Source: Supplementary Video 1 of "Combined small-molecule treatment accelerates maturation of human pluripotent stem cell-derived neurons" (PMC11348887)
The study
The authors screened small molecules for effects on the maturation of neurons made from human pluripotent stem cells, and tested a four-compound cocktail (GENtoniK) in several culture systems, including three-dimensional forebrain (cortical) organoids.

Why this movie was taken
It is the control of a pair; Supplementary Video 2 is the cocktail-treated organoid. This organoid received only DMSO, the solvent; organoid treatment ran from day 15 to day 50, and imaging was at about day 60. The intact, living organoid was loaded with the calcium dye Fluo-4 AM (shown in grey, brighter when calcium rises) and filmed without added stimulation on a confocal microscope with a 20x objective. Single panel. The methods give one frame every 5 s for 20 min (240 frames); this file has 200 frames, so its exact time span is unsure. No clock or scale bar is printed. The stem cell line is not stated for this movie.

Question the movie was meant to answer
Do cells in a vehicle-treated organoid show spontaneous calcium changes, and if so in which cells, how often, and with what timing relative to each other?

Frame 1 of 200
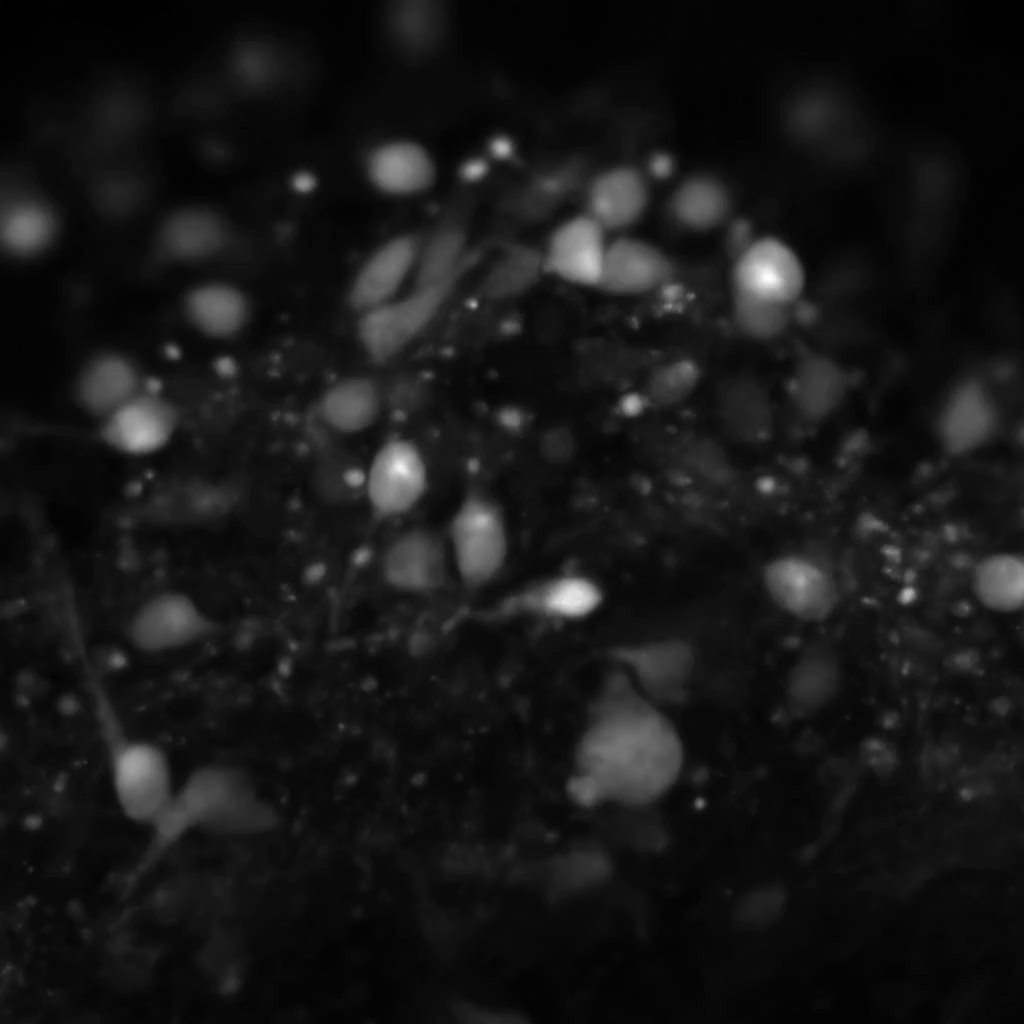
This is the outer part of a living cortical organoid at about day 60, where young neurons normally lie among neurites, with progenitors usually deeper. Here rounded and oval somata sit in a speckled meshwork. Several cells extend tapering processes, including one with a long, thin neurite, and spindle-shaped cells lie side by side near the probable tissue edge. These shapes fit immature or migrating neurons, but without markers radial glia or other progenitors cannot be excluded.

Inside cells, esterases trap Fluo-4, which brightens when cytosolic calcium rises. In developing neurons, depolarization opens voltage-gated calcium channels, and firing raises soma calcium for seconds. GABA, often still depolarizing at this stage, glutamate, gap junctions and store release can also drive or coordinate such signals. The film asks how far these mechanisms operate spontaneously in solvent-treated tissue, and whether cells act alone or together.

For now, the cells show a mosaic of dye signal: a few somata, including one with a tapered process, are much brighter than their neighbours. They may have high calcium, but uneven loading, depth or poor health could do the same. The small bright puncta are probably neurite cross-sections, dye-filled organelles or cell fragments. One frame gives only a baseline; activity requires a rise and fall within the same cell.

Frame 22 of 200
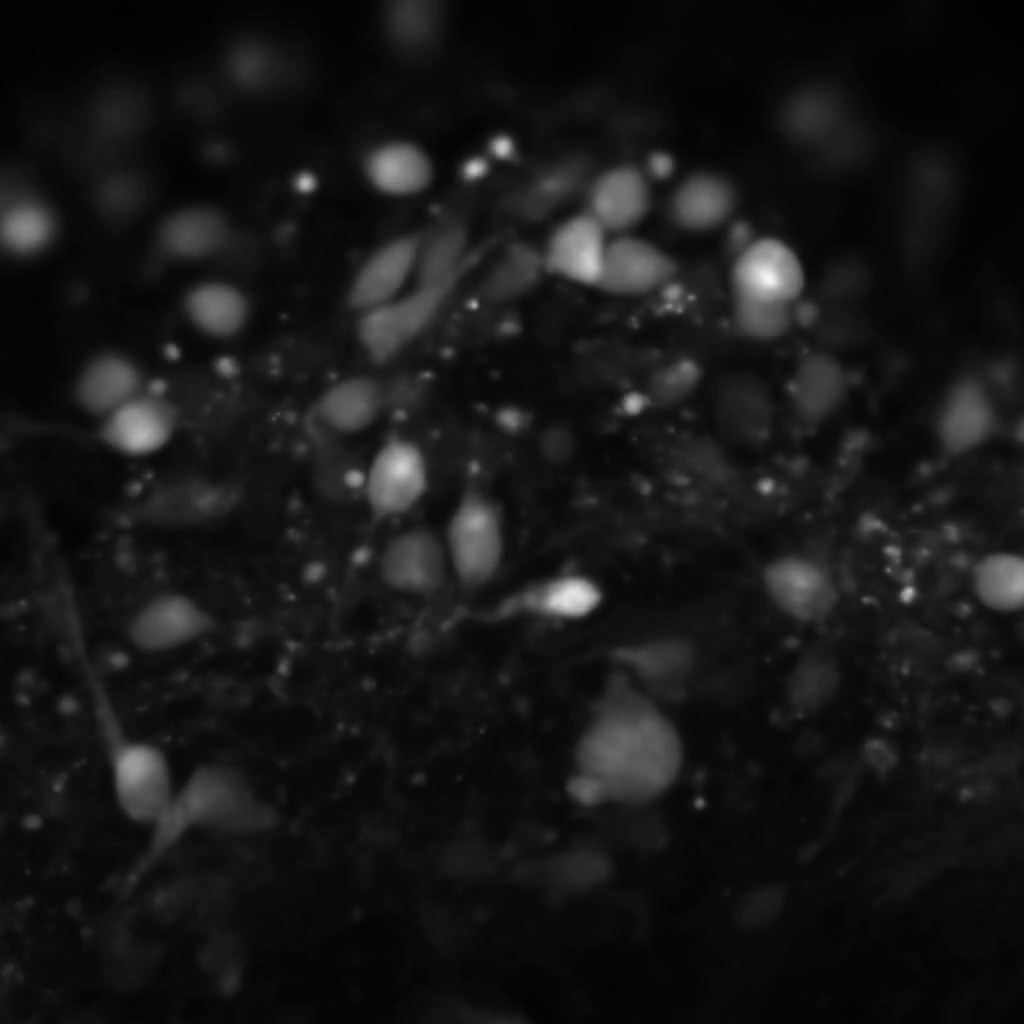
One fine neurite raises its calcium: about 45 s into the film, if frames are 5 s apart, a thin, otherwise almost invisible process running obliquely inward from the spindle-shaped cells lights up along at least seven soma widths. Its segments brighten together at frames 9-10, so the signal covers this length within about one sampling interval. A bead along it more than doubles, then sinks slowly and is still above rest at frame 22. Calcium diffusing inside a process would be far too slow for this, so the signal was probably regenerated along the way, most simply by a spike or depolarization opening voltage-gated channels, although a fast store-release wave is not excluded. The cell body it belongs to is not identifiable.

No large soma shows an equally clear rise and fall. The brightest cells, including the one with the tapered process, hold their signal, which favours uneven loading or steadily raised calcium over a brief transient. In cultured neurons, lone spikes often leave only a weak trace in soma calcium [PMC11452489], so silent somata may still have fired.

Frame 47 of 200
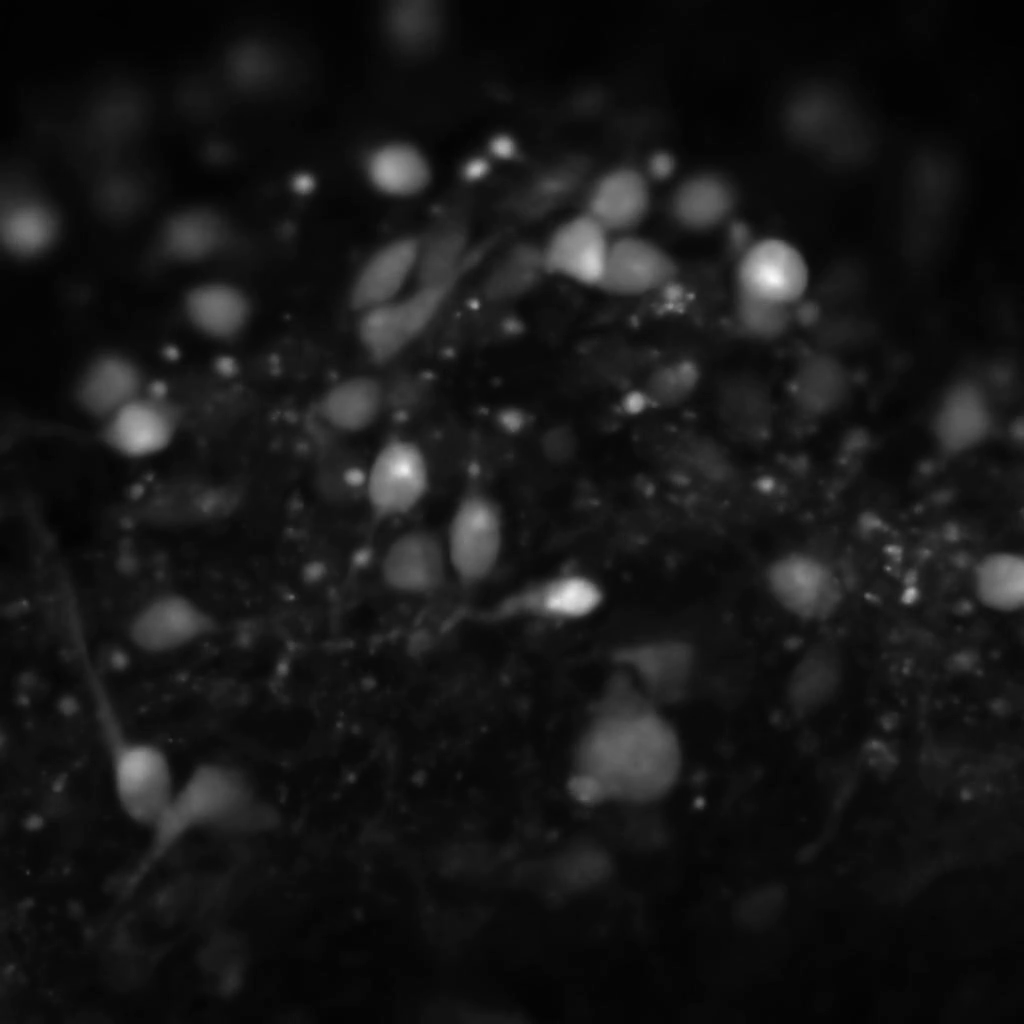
Several cells now signal separately. The tapered cell beside the long-neurite soma steps up by about a quarter at frames 27-29 and holds that level through frame 47, while the touching long-neurite soma does not follow. At the tissue edge, a small dim cell nearly doubles within about 10 s at frames 32-33 and loses half of its gain over the next minute. Inward, a soma-sized patch beside an oval cell climbs from about frame 22, peaks near frame 31 and is almost back by frame 42. Rapid onsets with holds or slow declines suggest sustained calcium entry or store release rather than one spike.

Around frame 30 the outer cells also brighten together while the inner ones dim, graded across the tissue. Such a gradient fits the organoid tilting slightly through the focal plane, so this is not good evidence of a shared wave. The tapered cell rises while its neighbours dim, and the edge cell jumps abruptly above the slow trend, so those two are best read as real transients. Their onsets differ by about 25 s, with no sign that one triggers the other.

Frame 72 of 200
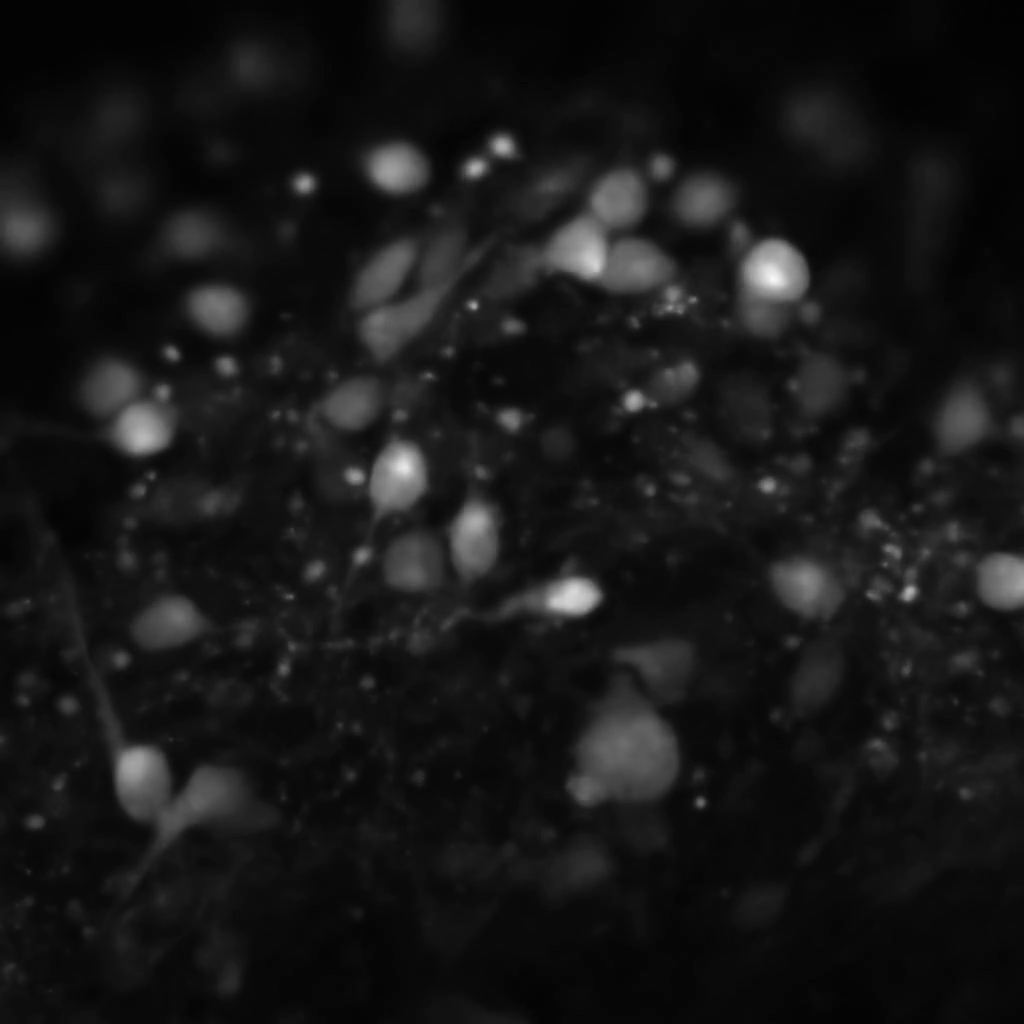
One small oval cell, lying amid the puncta inward from the brightest round soma, gives a spontaneous calcium transient. It is a faint shape in the meshwork until about frame 63, brightens by nearly half to a peak at frame 65, and sinks most of the way back by frame 72. At 5 s per frame this is a rise of roughly 10 s and a decline of more than 30 s, with its near neighbours steady. Its fast rise and gradual decline fit a short burst of calcium entry or store release followed by clearance.

A few frames earlier, at frames 60-61, a small bulb with a short attached process more than doubles its signal among the bright puncta, and it is still raised at frame 72. Its size suggests a neurite swelling or ending rather than a soma. The tapered cell beside the long-neurite soma keeps the raised level it reached earlier, now for more than three minutes. These signals begin at different times in separate places and the touching cells near the edge do not join, so there is no network burst. Connections are probably sparse, though activity is clearly not absent.

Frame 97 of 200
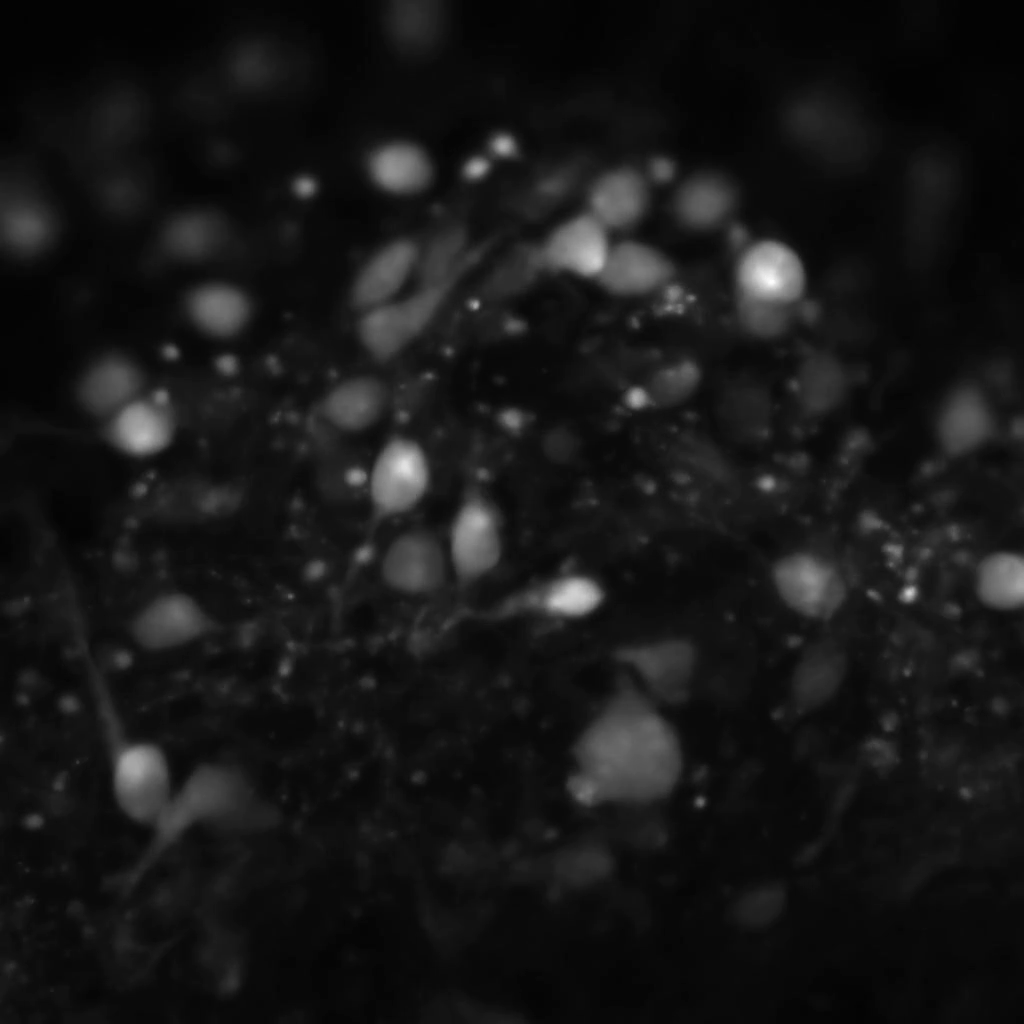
The long signals switch off. The tapered cell beside the long-neurite soma drops back at frames 89-90, within about 10 s, ending a plateau that lasted about five minutes if frames are 5 s apart. The bulb with the attached process dips briefly at frame 75, recovers and falls to rest at frame 88. Two fainter signals are shorter: a small body beside the largest soma is raised from frame 79 to 87, and a patch above an oval soma near the long neurite from about frame 83 to 88.

Sudden endings mean that calcium entry or release stopped and that pumps and exchangers then cleared the cytosol quickly; an uncontrolled leak in a dying cell would not be expected to reverse so cleanly. These endings fall within about 15 s of one another, but the onsets were minutes apart, and a few unrelated events would often cluster this way by chance. Progenitors could contribute, since spontaneous transients in embryonic rodent ventricular zone are attributed to radial glia [PMC4877528], but no cell here is identified. No wave crosses the tissue. Small opposite shifts of somata still fit slight tissue deformation.

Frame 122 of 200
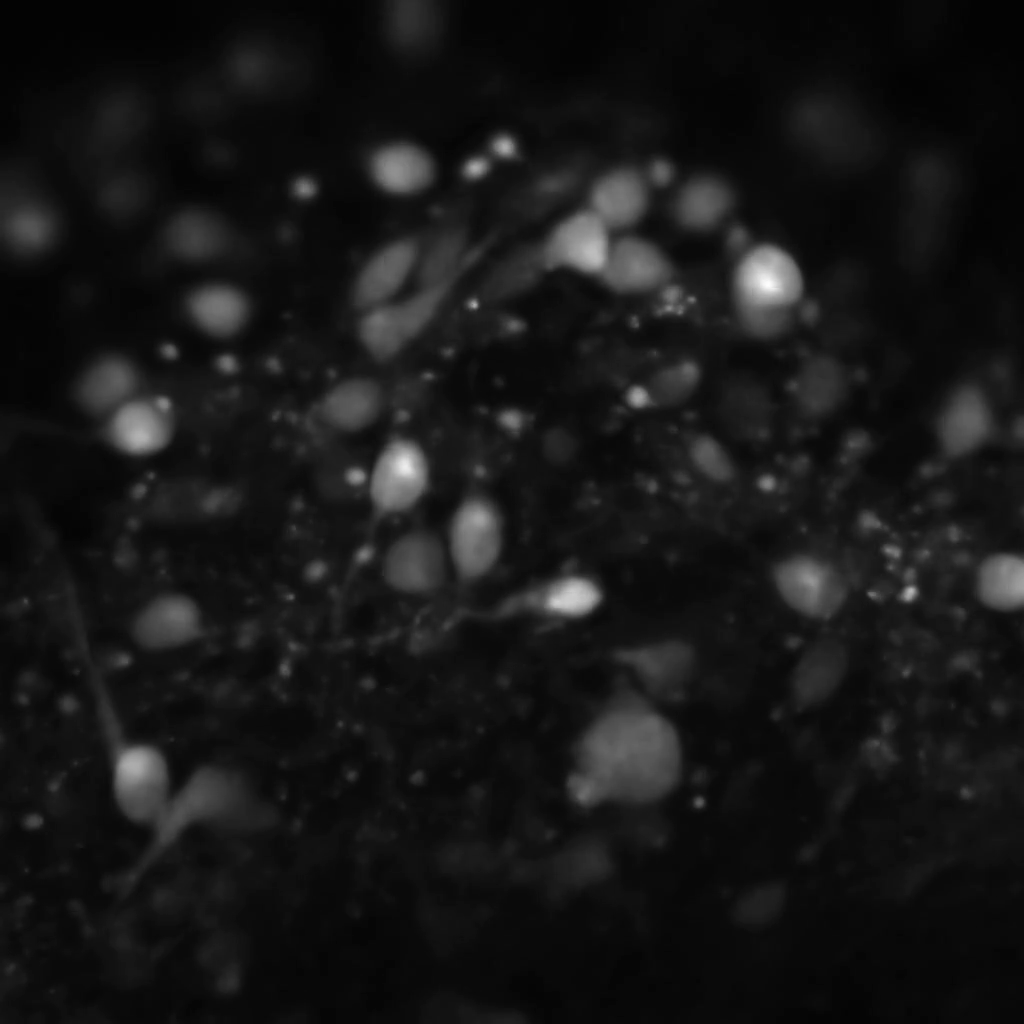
The small oval cell signals again, more strongly: its calcium roughly doubles between frames 112 and 116, in about 20 s at 5 s per frame, and is still high at frame 122. Nearly invisible just before, it now stands out from the meshwork as a smooth, filled body. This second rise comes about four minutes after its first, so the cell signals repeatedly.

Fluo-4 signal from a single spike would normally fade within seconds, so a hold of at least 30 s needs repeated firing, prolonged depolarization or continuing store release, in a progenitor or immature neuron. The cell's near neighbours stay steady, which argues against a focus shift and against synaptic or gap-junction spread. The bulb with the attached process lights again at about frame 118, and the small body beside the largest soma flashes at frames 121-122, but both lie well away from the oval cell and start at their own times. The tapered cell beside the long-neurite soma stays at its lower level. The tissue therefore holds several independent, intermittently active sources.

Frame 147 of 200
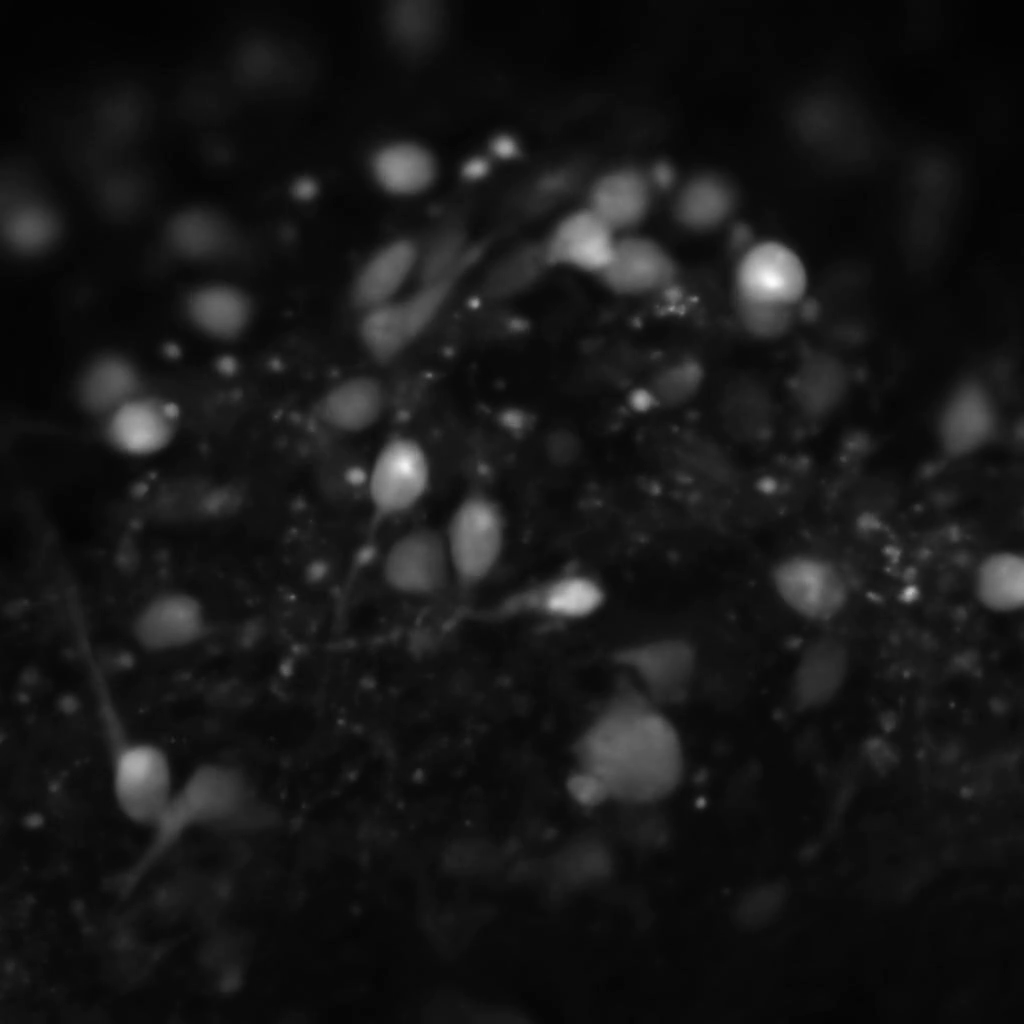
The oval cell ends its transient as a plateau: its calcium sags slowly to frame 131, then falls to rest within about 10 s by frame 133. The raised phase lasts about 100 s if frames are 5 s apart. The sharp end means clearance is fast, so calcium entry or release must have continued through the plateau. In cultured neurons, sustained depolarizations drive much larger calcium signals than lone spikes [PMC11452489]; those last under seconds, so here repeated firing, a much longer depolarization or store release would be needed.

Other sources take their turns. A soma-sized cell near the bulb, hidden in the background until now, rises at frame 127, waxes and wanes, and reaches its highest level at frames 142-146, about 60% above rest. A small rod-shaped body on the opposite side of the field more than doubles within one frame at frame 139 and is nearly back by frame 146, after about 35 s. The bulb itself drops at frame 127 and flickers once at frame 134. These onsets do not coincide, so this is activity in separate cells and processes without a shared rhythm.

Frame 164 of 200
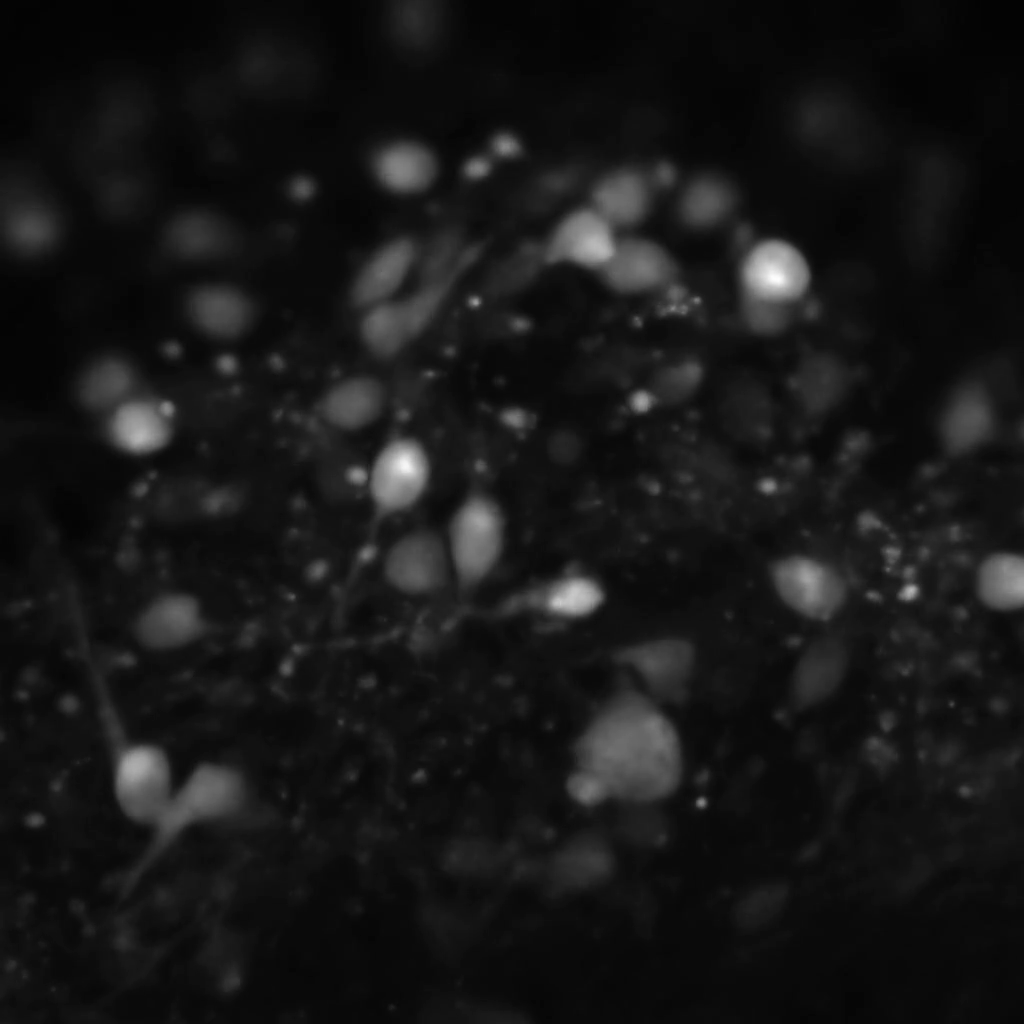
The tapered cell beside the long-neurite soma starts a second calcium plateau. Its soma brightens by about 45% between frames 157 and 160, within roughly 15 s at 5 s per frame, and stays high through frame 164; the first part of its process rises only slightly. The long-neurite soma touching it does not change, and other inner cells brighten only gradually, so focus drift does not explain a rise this fast in one cell. Its outline looks rounder and clearer because the soma fills with brighter dye, not because the cell changes shape.

Returning to a plateau after more than five minutes at rest shows that the cell can switch between two calcium levels. Prolonged depolarization with calcium channels held open, repeated firing or store release coupled to entry could each do this; the dye does not tell them apart. The previously hidden cell near the bulb settles by about frame 150, and the oval cell stays dim. Activity passes from one isolated cell to another, which fits cell-intrinsic signalling with weak network drive.

